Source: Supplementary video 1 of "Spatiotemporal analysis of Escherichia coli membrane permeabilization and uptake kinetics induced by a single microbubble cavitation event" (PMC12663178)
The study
The authors trigger one cavitation microbubble next to a layer of living E. coli MG1655 attached to poly-L-lysine-coated cover glass. They film the bubble with an ultra-high-speed camera and then, separately, follow uptake of the dye propidium iodide by fluorescence for about 10 min.

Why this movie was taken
It is the ultra-high-speed record of the bubble and the cell layer. A laser pulse focused on a magnetic bead (about 3 µm) at the image centre makes a tiny vapour nucleus, about 1-4 µm above the surface; a high-voltage spark then sends a pressure wave through the liquid. It is a single transmitted-light view (60x water objective, 640 nm pulsed laser illumination), in greyscale with no fluorescence, so dye uptake is not visible here. The small grains are bacteria; the scattered round objects are magnetic beads. Frames are 0.2 µs apart (5 million per second), with the clock printed in µs, 0.0 to 16.6. Scale bar 20 µm.

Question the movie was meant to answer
How does the bubble behave over time near the surface, and what, if anything, happens to the attached bacteria, when and where?

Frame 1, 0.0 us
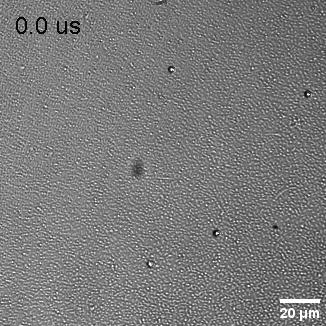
The system is a dense layer of living *E. coli*, held on the glass because positively charged poly-L-lysine binds their negatively charged surfaces. Each cell, roughly 1 µm wide and a few µm long, is enclosed by an outer membrane, a thin elastic peptidoglycan wall and an inner membrane. Wall and outer membrane together bear the turgor pressure, while the inner membrane keeps ions in and dyes such as propidium iodide out. The experiment asks whether fluid forces from one bubble, through shear, jetting or pressure, can tear cells off or breach this envelope. The whole record lasts under 17 µs, far too short for gene expression or repair, so any change seen here will be mechanical.

At 0.0 µs the layer looks undisturbed: the bacterial grains cover the field almost continuously, with no cleared patch and no bubble large enough to recognise. Several beads rest among the cells. A blurred dark spot a few µm across lies about 13 µm to one side of the image centre, where the targeted bead should be, so it is probably debris or an optical blemish; neither target nor nucleus can be recognised. Intact packing shows that the cells are attached, but says nothing about whether each membrane is sealed.

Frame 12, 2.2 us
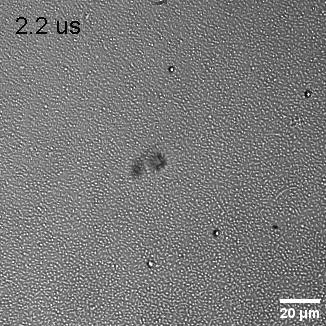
A bubble opens beside the bacteria and collapses within about 2 µs, loading the nearby cells first outward and then inward. It is a faint blur at 0.4 µs, about 14 µm across by 0.8 µs and about 19 µm by 1.8 µs. By 2.2 µs only a ragged remnant about 8 µm wide is left, so growth slows but collapse takes about 0.4 µs. That is quicker than atmospheric pressure alone should close a bubble this size, so a compressive phase of the spark's wave probably drives it. Near a wall, such collapses often send a jet toward the surface, but none is resolved here.

Bacteria stay beneath the growing bubble: at 1.2-1.8 µs grains fill its transparent interior with no empty patch, so the outward push alone did not clear them. The layer around it shows no cleared ring either; cells under the 2.2 µs remnant cannot be judged. A field-wide texture change at 1.4 µs reverses and is probably optical. Envelope damage would be invisible here.

The bubble arises near the image centre, beside the dark spot, which stays put; the spot is therefore probably fixed debris or an optical blemish.

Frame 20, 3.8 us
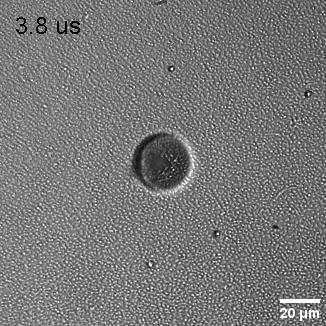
The first collapse has probably torn bacteria from the glass, and the bubble now loads their neighbours a second time as it rebounds. At 2.4 µs it is indented on one side, about 7 by 11 µm, suggesting asymmetric collapse and possibly a sideways or wall-directed jet, though none is resolved. As it reopens, a smooth patch about 8 µm wide lies where grains filled the first bubble. The patch stays in place with a pointed edge, and single bright grains beside it stay put, while the rim grows past them. A hole in the layer would behave this way; lensing or a liquid film should change with the bubble, so local cell loss is the better reading.

The bubble regrows to about 20 µm by 3.2 µs and 29 µm by 3.8 µs, exceeding its first maximum. A free rebound is usually smaller, so the tensile phase of the spark's wave is probably pulling it open. Its edge advances at roughly 7 m/s. Through a boundary layer probably about 1 µm thick, attached cells could briefly feel kilopascals of shear. Even so, cells outside the rim stay packed and beads stay put.

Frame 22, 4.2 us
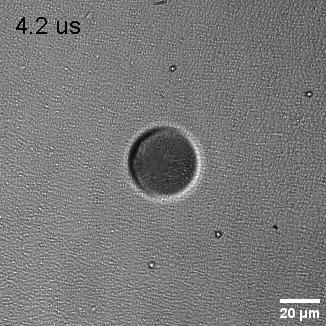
The bubble is still pushing liquid outward over the attached bacteria, widening from about 29 µm to 32 µm at 4.0 µs and 34-35 µm at 4.2 µs. Its rim still advances at roughly 6-7 m/s, with no clear slowing, so the wave's tension is probably still driving growth. Each cell probably feels its strongest shear as the rim sweeps past; cells now well inside may be covered by only a thin liquid film.

Inside the bubble, grains that are probably bacteria remain visible at 4.0 µs but fade by 4.2 µs. The surrounding layer also loses contrast, even far away, so this is probably optical rather than cells leaving. The smooth patch near the bubble's centre keeps its place and does not widen with the rim, as expected of a hole opened by the first collapse rather than of a lens or film moving with the bubble. Beads shift together sideways by roughly 1 µm, with at most a slight outward component, so the outflow has hardly moved them yet.

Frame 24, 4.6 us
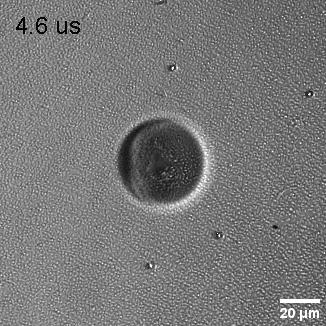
The bubble is driving liquid outward over the attached bacteria faster than before. It widens from about 35 µm to 38 µm at 4.4 µs and 44 µm now, so its rim speeds up from roughly 6-7 to about 11 m/s on average. A coasting rebound should slow as it grows, so this acceleration strengthens the case that the spark wave's tension is pulling the bubble open. Newly overrun cells probably feel stronger shear than those passed earlier.

Bacterial grains reappear on one side of the bubble at 4.4 µs and persist, in an arrangement that resembles the one there before the bubble formed. Many cells therefore stay bound beneath it, and the 4.2 µs fading was optical. The smooth patch, about 8 µm wide, stays in place without growing with the rim, so growth is not enlarging the probable hole. Cells under the widening dark crescent cannot be judged. Beyond the rim, packing holds. Beads on opposite sides have moved roughly 0.3-1 µm outward since 3.8 µs, while bacteria beside them shift much less, so the outflow is dragging the weakly held beads.

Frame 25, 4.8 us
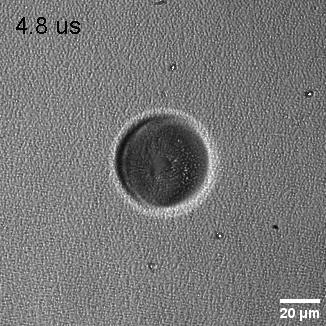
The bubble is still pushing liquid outward over the attached bacteria, widening from about 43-44 µm to 47 µm. Its rim therefore advances at roughly 8-10 m/s, near the recent pace and without firm evidence of slowing, so the wave's tension is probably still pulling it open. The moving rim is now loading cells some 23 µm from the bubble's centre, which the first expansion never overran.

The dark crescent narrows, and fine texture appears where it lay. This suggests that the crescent depends on how the curved interface bends light, and some bacteria may remain there. Bright grains also persist on the opposite side. Others below the centre fade, but the whole layer's texture changes too, so this is not evidence of detachment. The smooth patch remains about 8 µm wide and fixed, still best read as a hole left by the first collapse. Beyond the rim, bacterial packing stays continuous. The nearer beads now lie roughly 0.5-1 µm farther out than at 3.8 µs, as weakly held particles in outflow would; single-frame steps are too noisy to give their speed.

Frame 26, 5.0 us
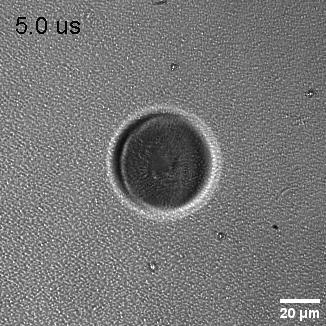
The bubble is still pushing liquid outward over the attached bacteria, but perhaps less strongly. It widens from about 47 µm to 48-49 µm, a rim speed of roughly 4-6 m/s, down from 8-10 m/s. If this holds, the wave's tension is fading and ambient pressure is starting to brake the outflow. The blurred rim makes one interval insufficient to tell. Shear on newly passed cells would ease too, although a later collapse could load them again in the opposite direction.

The bright grains on one side of the bubble vanish within 0.2 µs while texture across the whole field also changes. Sudden mass detachment is therefore less likely than an optical change. Fine texture persists across much of the interior, and the smooth patch, still about 8 µm wide, stays near the centre without following the rim, so the probable hole has not grown. Outside, cell packing remains continuous, and the nearer beads remain displaced outward by roughly 1 µm relative to 3.8 µs.

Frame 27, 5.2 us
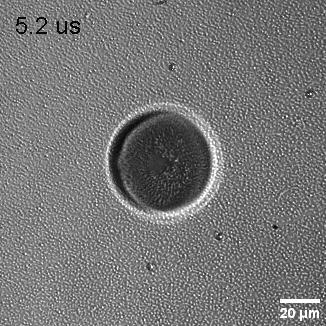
The bubble is still forcing liquid outward over the attached bacteria, widening from about 48-49 µm to 51 µm, so its rim moves at roughly 6-7 m/s. That is no slower than in the last interval but below the 11 m/s peak. Growth has probably eased as the wave's tension weakens, although the braking I suggested at 5.0 µs is not yet established. Shear now reaches cells about 25 µm from the bubble's centre.

Grains that vanished at 5.0 µs reappear beside and below the centre, partly in the arrangement seen there before the bubble formed. Detached cells would not return in place within 0.2 µs, so that loss was optical, and many bacteria remain bound beneath the bubble. The smooth patch stays about 8 µm wide while the rim advances, as a fixed hole would. Beyond the rim, packing is continuous. Beads on three sides now sit roughly 0.5-1.5 µm farther from the bubble than at 3.8 µs, while the bacteria beside them, after a shared sideways image shift, hardly move radially. The outflow is therefore sliding beads past cells that stay anchored.

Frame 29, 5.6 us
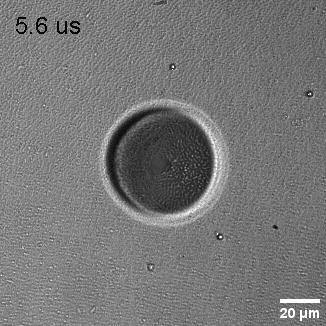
The bubble is still pushing liquid outward over the attached bacteria, but more slowly. It widens from about 51 µm to roughly 54-55 µm, so its rim averages about 4 m/s, down from 6-7 m/s. Ambient pressure and the spreading of the flow could together remove about 2 m/s from a bubble this size in 0.4 µs. The braking I suggested at 5.0 µs is therefore now better supported, and the wave's tension has probably weakened or passed. Shear on newly overrun cells should be easing.

Bacterial texture fades across the whole field, even far from the bubble, while several beads look crisper. That fits a focus or illumination change rather than mass detachment. Inside, grains are now clearest between the centre and one side of the rim, where many cells remain bound; their fading elsewhere is not evidence of loss. The 8 µm smooth patch neither grows nor follows the rim, as a hole left by the first collapse would. The nearer beads stay roughly 0.8-1.6 µm farther out than at 3.8 µs, so the outflow's push on them persists.

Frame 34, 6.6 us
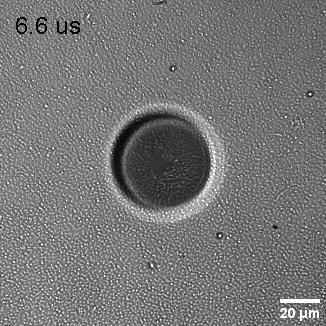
The bubble reaches its maximum and begins a second collapse, so flow over the attached bacteria reverses from outward push to inward pull. It peaks at about 56 µm near 5.8-6.0 µs, then shrinks slowly to 55 µm by 6.2 µs and faster to about 50 µm by 6.6 µs, its rim retreating at roughly 6 m/s. Atmospheric pressure alone should give only about 2 m/s this soon after the maximum, so another compressive phase of the wave probably helps drive it.

Grains continue through the bright rim where it has just retreated, so many bacteria there probably survived its passage in place, although membrane integrity is invisible. The 8 µm smooth patch does not shrink with the bubble, which favours a hole in the layer over lensing.

Beads on three sides, pushed outward until about 6.0 µs, shift back inward by roughly 0.5-1 µm by 6.6 µs, while the bacteria beside them move much less. Weakly held beads in reversing flow would do this; image distortion would have moved both.

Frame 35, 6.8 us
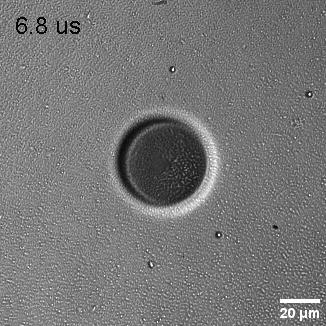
The bubble's second collapse is accelerating, so liquid now rushes inward over the attached bacteria faster than before. Its diameter falls from about 50 to 46 µm, a rim speed of roughly 10 m/s against 6 m/s earlier. Liquid inertia focuses as the cavity shrinks, probably with help from the wave's compression, so shear on cells near the rim should be rising.

Most nearer beads shift roughly 0.5 µm toward the bubble, although one interval is noisy, while the bacterial pattern at similar distances moves by under about 0.2 µm. This strengthens the case for weakly held beads being drawn by the inflow past anchored cells, rather than an image distortion.

Grains along one side of the interior sharpen, in much the arrangement they had before the bubble, so many bacteria remain bound there; texture outside softens field-wide, which is optical. The smooth patch holds at about 8-9 µm while the bubble shrinks, again as a hole in the layer should.

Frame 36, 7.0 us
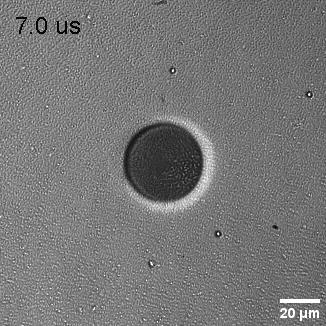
The second collapse is still speeding up, so liquid rushes inward over the attached bacteria at about 15 m/s at the rim, against 10 m/s in the last interval. The bubble shrinks from about 46 to 40 µm and stays nearly circular, as inertia focuses into a smaller cavity; shear on cells near the rim is probably rising.

Three beads about 46-52 µm from the bubble's centre move roughly 0.4-0.6 µm inward, while one about 80 µm away barely moves. Simple converging flow predicts about 0.5-0.65 µm for the nearer beads and 0.2 µm for the far one. The bacterial pattern near the beads shifts by less than 0.1 µm, so inflow drag on weakly held beads explains the motion better than image distortion.

Where the rim has withdrawn, fine texture continues without a cleared ring, so many bacteria probably remain bound despite this shear, though speckle may contribute. The smooth patch keeps its size and place but is less distinct as overall contrast falls; it remains best explained by cells lost in the first collapse.

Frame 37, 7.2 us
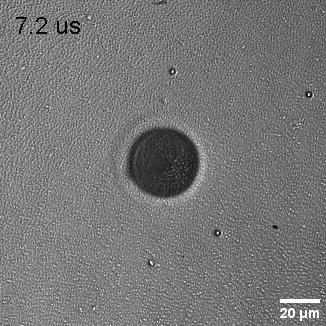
The second collapse continues, with liquid still rushing inward over the attached bacteria, but it has stopped visibly accelerating. The bubble shrinks from about 40 to 36 µm and stays nearly round, a rim speed of roughly 10 m/s. The change in its bright edge makes the rim hard to place, so the earlier 15 m/s may have been an overestimate; since 6.6 µs the mean is about 12 m/s. Alternatively, the wave's compression may be easing.

Three beads 45-51 µm from the centre move inward by roughly 0.5 µm, the far one by about 0.2 µm, and a small fleck about 32 µm out by at least 1 µm. Motion that grows closer to the bubble fits converging flow, and heavy beads may also be coasting on earlier momentum.

Bacterial texture continues where the rim has withdrawn, so many cells probably remain bound. The smooth patch stays about 8-9 µm wide with a sharp, pointed boundary against neighbouring grains that have kept their places since the rebound began, as the edge of a gap in the layer should look.

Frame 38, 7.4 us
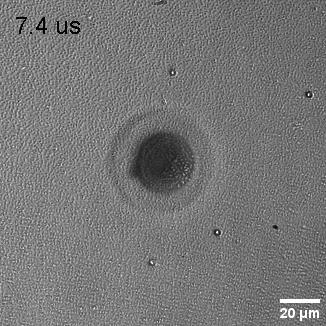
The second collapse keeps dragging liquid inward over the attached bacteria. The dark cavity shrinks from about 36 to 31 µm, so its rim retreats at roughly 12-13 m/s, close to the mean since 6.6 µs. The apparent bulge on one side lies exactly where the fixed dark spot was, so the spot is emerging from under the rim and the cavity itself is still roughly round. Its whole edge blurs, so it may be curving or lifting away from the cell plane.

A faint ring about 50 µm across now surrounds the cavity. It could be a defocus fringe or the wider, out-of-focus part of the bubble farther from the glass; it is not a cleared band, because bacterial texture runs through it. A final-collapse shock is unlikely while the cavity is still this large.

Bright grains on one side stay in nearly the same place as the rim nears them, as bound cells would. The smooth patch loses its outline as the interior blurs, so its extent cannot be judged now. Nearer beads shift inward by about 0.2-0.7 µm and the far one hardly moves, again fitting inflow.

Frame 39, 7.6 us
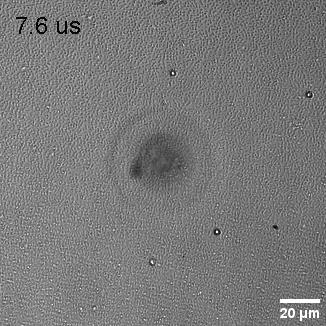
The second collapse is ending close to the bacteria as the cavity's sharp image dissolves. The dark disc, 31 µm across, becomes a pale, diffuse shadow of about 26-28 µm, which could be lifting out of focus, thinning or breaking into smaller bubbles. The darker lobe at its edge is the fixed dark spot, now uncovered, not part of the bubble. The diffuse edge makes rim speed unreliable, and no jet or shock is resolved. The faint 50 µm ring persists around the shadow, so part of the bubble may still be wider farther from the glass, although a fringe remains possible.

The bright grains lose their prominence as the bubble thins over them, so their brightness depended on viewing through the cavity. Fine texture continues over much of the exposed ground with no cleared ring, as expected if many bacteria remain bound. A smooth area persists at the shadow's centre, where the earlier patch lay, but is too obscured to size. Nearer beads still move inward by about 0.2-0.4 µm and the far one barely moves, so inflow or coasting continues.

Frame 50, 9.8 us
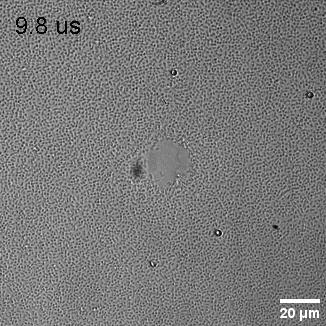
The bacteria have now been torn from the glass beneath the final collapse, leaving a ragged gap about 22 by 24 µm that takes in the smaller patch cleared earlier. By 7.8 µs the cavity has split into three fragments, 5-11 µm long, around a clear centre. They swell and round off until 8.2 µs, fade at 8.4 µs and are gone by 8.6 µs, yet the gap remains, so it is not lensing by the bubble. Fragments around a clearing fit a jet that pierced the bubble and spread along the glass, but none is resolved.

A faint round outline lingers about the gap and contracts, from about 44 µm at 8.6 µs to 33 µm at 9.2 µs; at 9.4 µs the gap darkens briefly. Out-of-focus remains of the bubble, collapsing later above the layer, would explain both. A tiny dark bubble appears at the gap's edge at 9.4 µs.

Bacteria are still packed outside the gap. Beyond about 22 µm from its centre they keep their pre-bubble arrangement, but within roughly 6 µm of its edge the old pattern is lost, so cells there were probably shifted, tilted or partly replaced. The beads' inward drift has stopped, and they creep slightly back outward.

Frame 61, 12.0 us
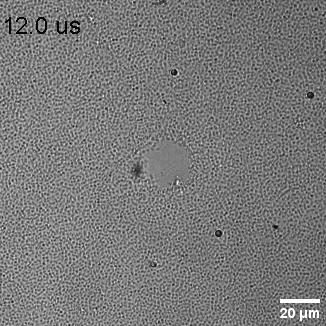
Two small bubbles reopen at opposite edges of the gap, and the larger one tears away a few more bacteria. They are about 4-6 µm wide at 10.2 µs, probably seeded by gas left from the shattered cavity and pulled open by a further tensile phase of the wave. The smaller peaks near 6 µm at about 10.6 µs and has nearly vanished by 10.8 µs. The larger grows to 15-16 µm by 10.8 µs, its rim averaging about 10 m/s early on, then shrinks and blurs until it is gone by 12.0 µs. Ambient pressure could drive a collapse of that size and duration near a wall.

A wedge of cells about 5 µm across, present at 9.8 µs beneath the larger bubble, is now missing, so the gap's outline is rounder. Otherwise the gap stays about 23 µm wide, suggesting most loss came from the main collapse. Bright grains at its edge may be partly peeled cells. Beyond it, bacteria remain packed, and the beads' shared sub-micrometre shift gives no sign of radial flow.

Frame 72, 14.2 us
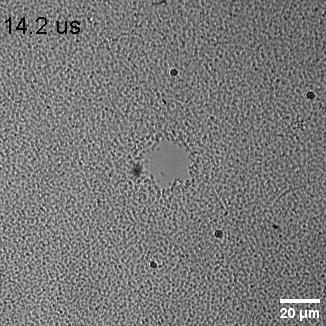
The system is now close to mechanical rest: one weak rebound crosses the gap's edge without visibly tearing off more bacteria. It appears as a faint arc at 12.4 µs where the larger secondary bubble collapsed, is clearest at 12.8 µs with about 10 µm showing over bare glass, and has gone by 13.4 µs. Gas left after that collapse probably re-expanded, and ambient pressure could close a bubble this small in about half a microsecond. How far it reached over the cells is unclear.

The gap keeps its ragged outline and 23 µm width, and bright grains persist at its edge near the rebound. Bacteria there have probably already lost their weakest-bound neighbours, and the remaining poly-L-lysine bonds withstood this smaller load. Beyond the gap, cells stay packed; the coarser texture alternates with finer texture across the whole field, so it is optical. Beads show no consistent radial movement. Attachment still does not reveal whether the surviving membranes are sealed.

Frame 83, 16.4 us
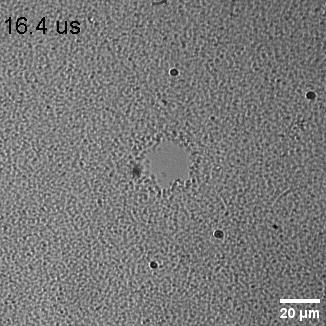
The bacterial layer is now mechanically at rest: no further bubble is visible over it, and no more cells are lost. The gap stays about 23 µm wide with the same ragged outline, as expected if any leftover gas is too little, or the remaining pressure too weak, to reopen a visible cavity. Bare glass therefore covers only about one-seventh of the area the bubble spanned at its 56 µm maximum, so most of the ground that its rim swept over still carries bacteria.

Grains at the gap's edge keep strong contrast while the rest of the layer softens. These cells may be tilted or partly peeled, held by fewer poly-L-lysine contacts, though scattering at the edge could look similar. The softening is field-wide and optical, and the beads stay in place to within about 0.5 µm.

Any torn envelopes would have had almost no time to leak or reseal. Whether the attached cells, especially those at the edge, are permeable needs the separate propidium iodide record.

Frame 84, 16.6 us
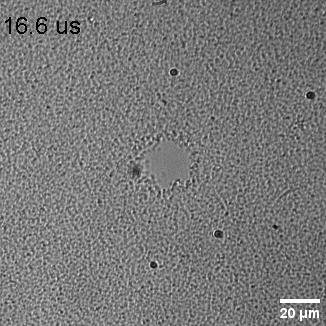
The bacterial layer stays at mechanical rest in this last 0.2 µs: no bubble reopens, the gap keeps its ragged 23 µm outline, and no cell visibly leaves or settles back onto the bare glass. The clusters bordering the gap hold their positions and strong contrast, so the poly-L-lysine bonds of these edge cells are holding now that the flow has died away.

Farther out, the fine texture changes between frames although the beads stay put to within about 0.5 µm, so speckle or illumination contributes to it. Even so, beyond about 22 µm from the gap's centre the bacteria have kept the arrangement they had before the bubble; nearer the gap that pattern is gone, so cells seen there need not be in their original places.

Overall, the lasting visible damage is a localised patch of detachment, probably begun by the first collapse, greatly enlarged by the main collapse and slightly extended by a secondary bubble. Collapse-driven flow near the glass, perhaps a jet, is the likeliest cause, since growth did not enlarge the patch and the outermost swept cells stayed in place. Their membrane integrity remains unknown here.

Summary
*E. coli* bound to poly-L-lysine stay on the glass until fluid forces exceed their adhesion. A bubble grew to about 19 µm by 1.8 µs with cells still visible beneath it, then collapsed by 2.2-2.4 µs. As it reopened, a smooth patch about 8 µm wide lay where those cells had been, so the first collapse probably detached some. The bubble rebounded to about 56 µm near 5.8-6.0 µs (the authors report a maximum radius of 29.7 µm), probably driven by tension from the spark's wave. Its rim swept outward at up to about 11 m/s without widening the patch. The second collapse reached roughly 10-15 m/s and left three fragments at 7.8 µs, gone by 8.6 µs. A ragged gap about 22 by 24 µm was then exposed. A faint outline contracted over it until about 9.4 µs, probably out-of-focus remains of the bubble. Small secondary bubbles at the gap's edge (10.2-12.0 µs) removed a few more cells; a weak rebound (12.4-13.4 µs) visibly removed none. The layer was then stable to 16.6 µs.

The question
The movie answers this partly. It clearly shows two growth and collapse cycles, fragmentation and small late bubbles (0.4-13.4 µs). It also clearly shows local detachment: cells are continuous at 0.0 µs and missing from the centre by 8.6-16.6 µs, over about one-seventh of the area spanned at maximum. Loss followed collapse rather than growth, probably in two main steps. Beyond about 22 µm from the gap's centre, cells kept their original arrangement although the rim passed over some of them; within roughly 6 µm of the gap's edge they did not. The cause is inferred: the authors describe a jet at collapse, but I cannot resolve one or a shock. Membrane integrity and viability are not answered here; the paper's dye movie, apparently of the same field, shows a similar unstained hole with propidium iodide-positive cells concentrated around it.

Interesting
1. The 8 µm smooth patch appeared only after the first collapse and stayed fixed while the bubble more than tripled in width. This suggests a first collapse of only a 19 µm bubble already detached cells, and the second enlarged the gap. Confidence is moderate to high; lensing is hard to reconcile with its fixed, pointed outline. Test: suppress the rebound and image the site after the first collapse.

2. Bacteria bordering the gap keep strong contrast to 16.6 µs and no longer match the pre-bubble pattern. They may be shifted or partly peeled, and mechanically injured. Confidence is moderate for rearrangement, low for peeling. Test: map propidium iodide uptake against distance from the gap in this same field, cell by cell, then track regrowth; tilt would need three-dimensional imaging.

3. The nearer beads moved roughly 1-2 µm outward by about 6.0 µs, then about 2.5-3 µm inward by 7.6 µs, and partly back by 16.6 µs, while bacteria beside them moved far less. Flow therefore reached well beyond the gap, sliding loosely held beads past anchored cells. Confidence is moderate to high for the motion. Test: compare free and covalently fixed beads.

